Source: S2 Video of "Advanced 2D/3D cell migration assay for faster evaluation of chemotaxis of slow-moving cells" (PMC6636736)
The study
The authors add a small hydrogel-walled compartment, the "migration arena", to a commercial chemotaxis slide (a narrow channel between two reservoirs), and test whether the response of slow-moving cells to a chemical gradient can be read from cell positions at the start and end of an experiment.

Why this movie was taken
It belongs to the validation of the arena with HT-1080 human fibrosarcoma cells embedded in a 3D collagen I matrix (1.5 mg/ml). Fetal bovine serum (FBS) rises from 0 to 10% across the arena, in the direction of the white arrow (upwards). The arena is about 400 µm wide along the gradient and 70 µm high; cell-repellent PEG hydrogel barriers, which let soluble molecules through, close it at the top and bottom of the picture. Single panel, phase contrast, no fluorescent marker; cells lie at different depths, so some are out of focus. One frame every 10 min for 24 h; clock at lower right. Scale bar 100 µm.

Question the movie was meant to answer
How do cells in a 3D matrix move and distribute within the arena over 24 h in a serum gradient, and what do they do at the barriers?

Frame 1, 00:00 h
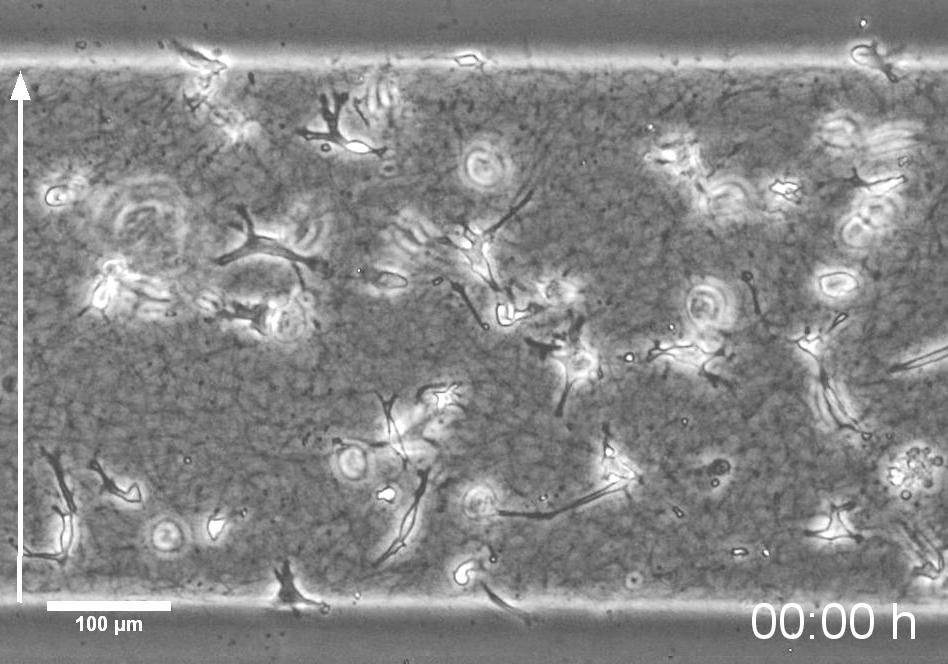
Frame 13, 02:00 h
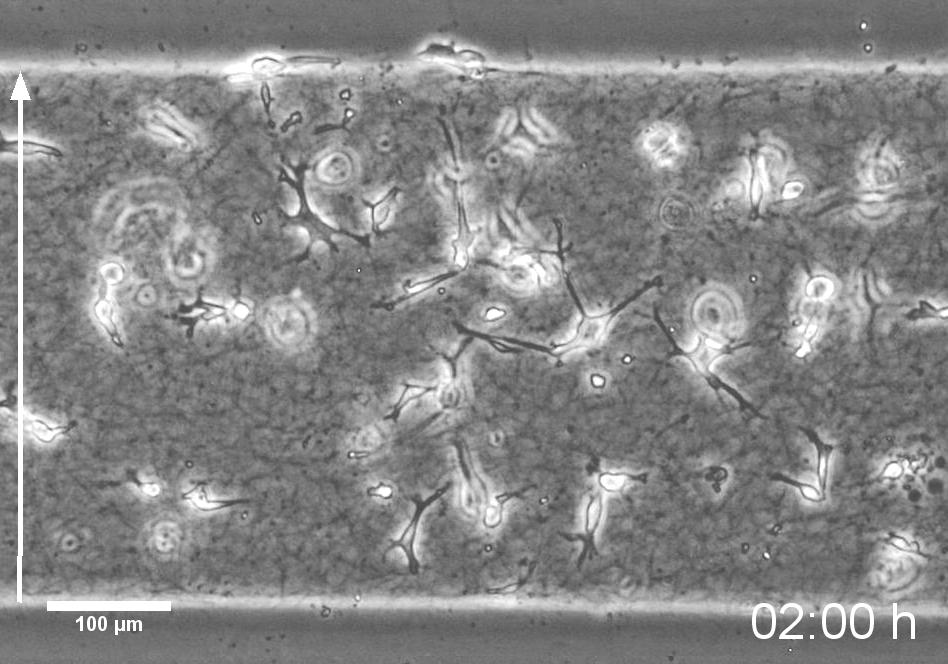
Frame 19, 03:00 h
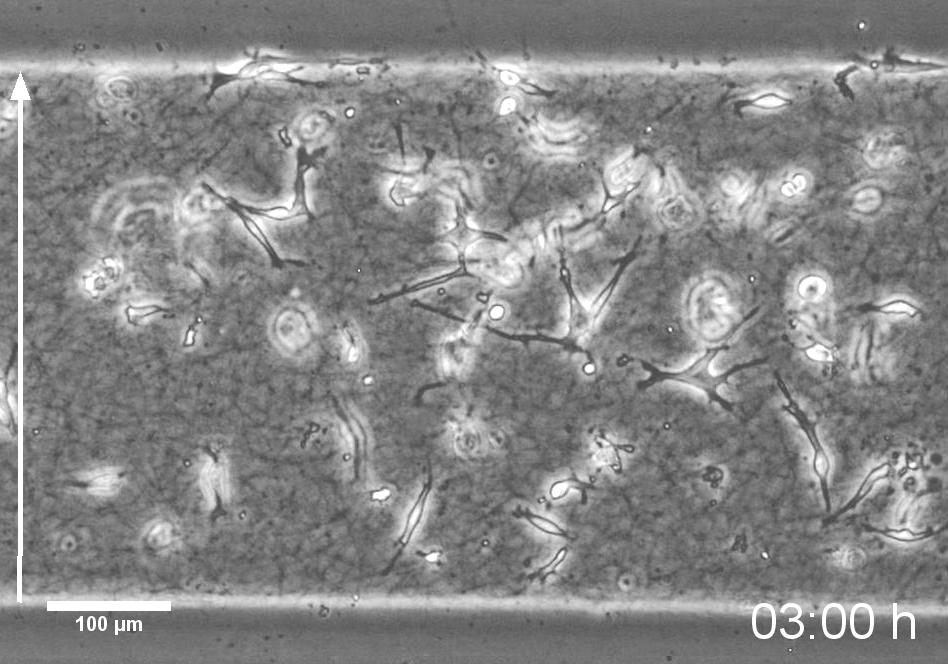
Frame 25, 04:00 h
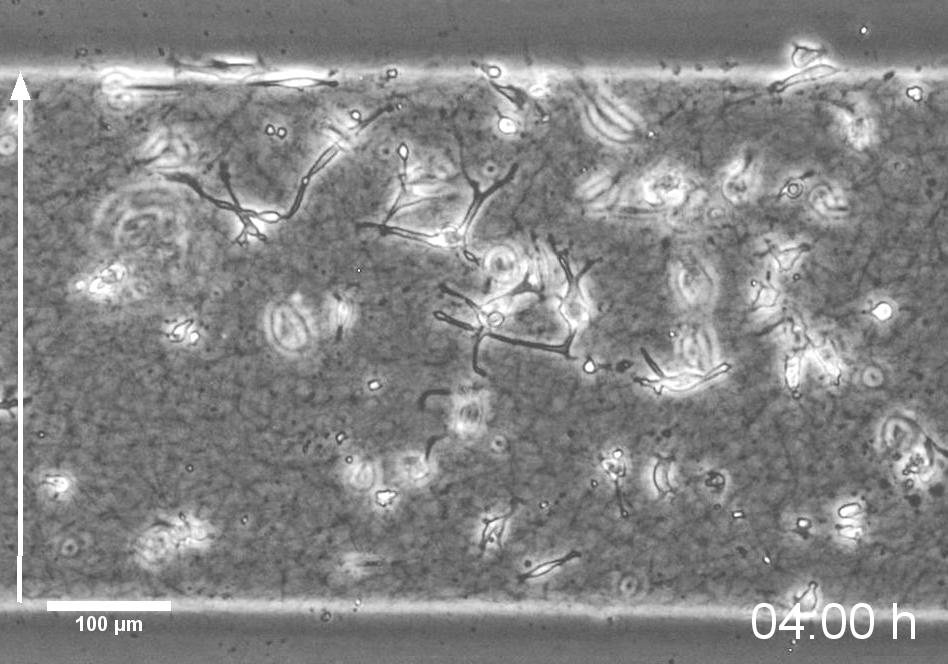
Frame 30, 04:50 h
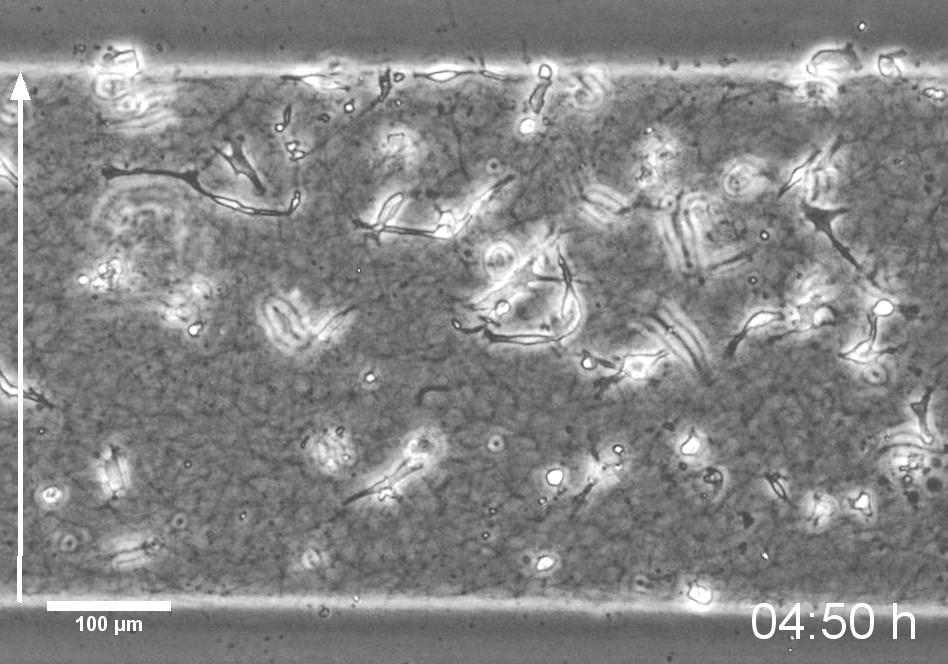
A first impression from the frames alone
The population changes from long dendritic arms to more compact, short-armed shapes after about 6-7 h. Seen: until about 05:00 many cells carry several thin arms, some near 80 µm. From about 07:20 most in-focus cells are compact, triangular or short spindles, although long forms still occur. Established elsewhere: serum lipids such as LPA activate Rho and contractility and can retract processes. Inference: the change could mark serum arrival, softening or remodelling of collagen, or adaptation after embedding. It roughly overlaps the main population shift, so a change in migration mode may accompany it. Focus selection is a serious alternative.

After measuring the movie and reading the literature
Cancer cells lose long arms after five hours
In one movie, fibrosarcoma cells inside a collagen gel show much less long, branched arm length after about 3 to 6 hours, and at least three of seven long-armed cells followed drew their arms in while in view, but what causes this, serum included, was not tested.

What caused the change is untested: the paper gives no 3D HT-1080 movie in uniform serum, no inhibitor and no depth stack. What follows is one movie.

Early on, many cells are strikingly branched, with arms that can approach 100 µm. By 8-9 h most in-focus cells in the body of the gel are compact or short spindles. Dark arm length falls from 825-854 µm per frame to 333-433 after 8 h, with a best step at 5.0 h (4.25-5.25), earlier than the first reader's title. In 20 shuffled crops, partly blind, cells with an arm over about 40 µm fall from 8-9 to 1-3 per frame.

Focus is not the main reason: collagen texture is constant, early objects are longer in 5 of 5 sharpness-matched bins, and the number of sharp objects is steady to 10 h. Seven long-armed cells were followed from frame 19. Three of seven drew in or rounded up while in focus, one of which re-extended arms and one seemed to divide; two shortened and were then lost; one was ambiguous; one stayed long until about 6 h. So retraction in view is real, reversible at least once, and counted in few cells chosen for being long.

Some measurements go against a simple lasting switch. In the low-serum band arms partly return after 8 h, and there is a small rise at the end of the movie. This leaves room for serum: the loss lasts longer where serum is higher. Against serum as trigger, a 40 kDa tracer is mostly in place by 1 h, the low-serum side has the earliest point estimate, though intervals overlap, and cells in uniform 0% serum also look mostly compact at 24 h. I put serum at about one in four.

Long spindles persist along the high-serum wall, outside the measured area, so departure of elongated cells may contribute, but 0 of the 7 followed cells was seen to do this. Division, sealed-channel conditions and collagen remodelling remain open.

The source paper does not discuss shape over time in the passages read. Its S3 Fig B, made for viability, shows a similar contrast between 0 and 24 h, with elongated cells again at 48 h; the 24 h picture is dim. HT-1080 cells are known to take both protruded and round forms in collagen. What is left as new is the timing in one uncontrolled movie. I judge it a real, rather ordinary change of a known kind. A 0% serum movie with depth stacks and complete tracks would decide.

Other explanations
1. Serum-triggered retraction (about 25%). For: serum lipids can retract processes (recalled); a 40 kDa tracer is stable by 4 h; the loss is more lasting in the high-serum and middle bands than in the low-serum band, where arms partly return. Against: the tracer is already about 75-85% of plateau at 1 h (read off Fig 2); point estimates put the low-serum side first, though intervals overlap; cells in uniform 0% FBS also look mostly compact at 24 h (Fig 3A, low resolution, no 0 h picture). The movie cannot exclude a slow response.
2. Elongated cells leave for the high-serum barrier (about 10% as main route; may contribute later). For: spindles persist along the barrier from 9 to 24 h, outside the measured area; low-band halo area falls from 9,211 to about 3,000-4,400 µm2. Against: 0 of 7 followed cells seen to do so; full tracks not made.
3. Focus or depth selection (about 5% as main cause). Against: texture, matched sharpness and retraction in focus. No z-stack.
4. Sealed-channel medium, temperature or light stress (about 10%). Frame-to-frame change declines over 24 h in all bands, which falling cell number would also give. Reported viability near 95% at 24 h speaks against gross toxicity.
5. Collagen softening or remodelling: untested, counted with the best explanation.

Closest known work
Nearest opened: PMC4872764: HT-1080 in 3D collagen take protruded or round interphase forms and divide rounded or elongated. Same: cell, matrix, shapes. Left as new: only the timing, a population fall in arm length near 5 h in one serum-gradient movie.
PMC3857815 (opened): HT-1080 in synthetic gels and collagen, rounded and elongated forms, Rho-kinase-dependent movement; 6 h tracking, no population change with time in the passages read.
PMC1762019 (opened): LPA and S1P drive HT-1080 migration and collagen invasion; no arm retraction in the passages read.
PMC7253430 (abstract only): induced mesenchymal-to-amoeboid switch of HT-1080 in collagen by active RhoA or dasatinib.
PMC4493509 (abstract only): keratocytes keep dendritic form in compliant collagen; other cell, days.
Retraction of fibroblast dendrites by LPA or serum is recalled and was not found in the searches.

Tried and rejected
First object segmentation had too high a sharpness cut, kept almost nothing and crashed; repeated. Absolute thresholds 75 and 85 found almost no arms even early and are not used. A travelling serum front was tested by band timing and not supported, with overlapping intervals. Global defocus rejected as main cause. Departure to the barrier was in an earlier draft an equal partner; following 7 cells gave 0 seen to do it, so it was lowered. S1 Video is another cell and surface. Search on sealed channels gave nothing relevant.

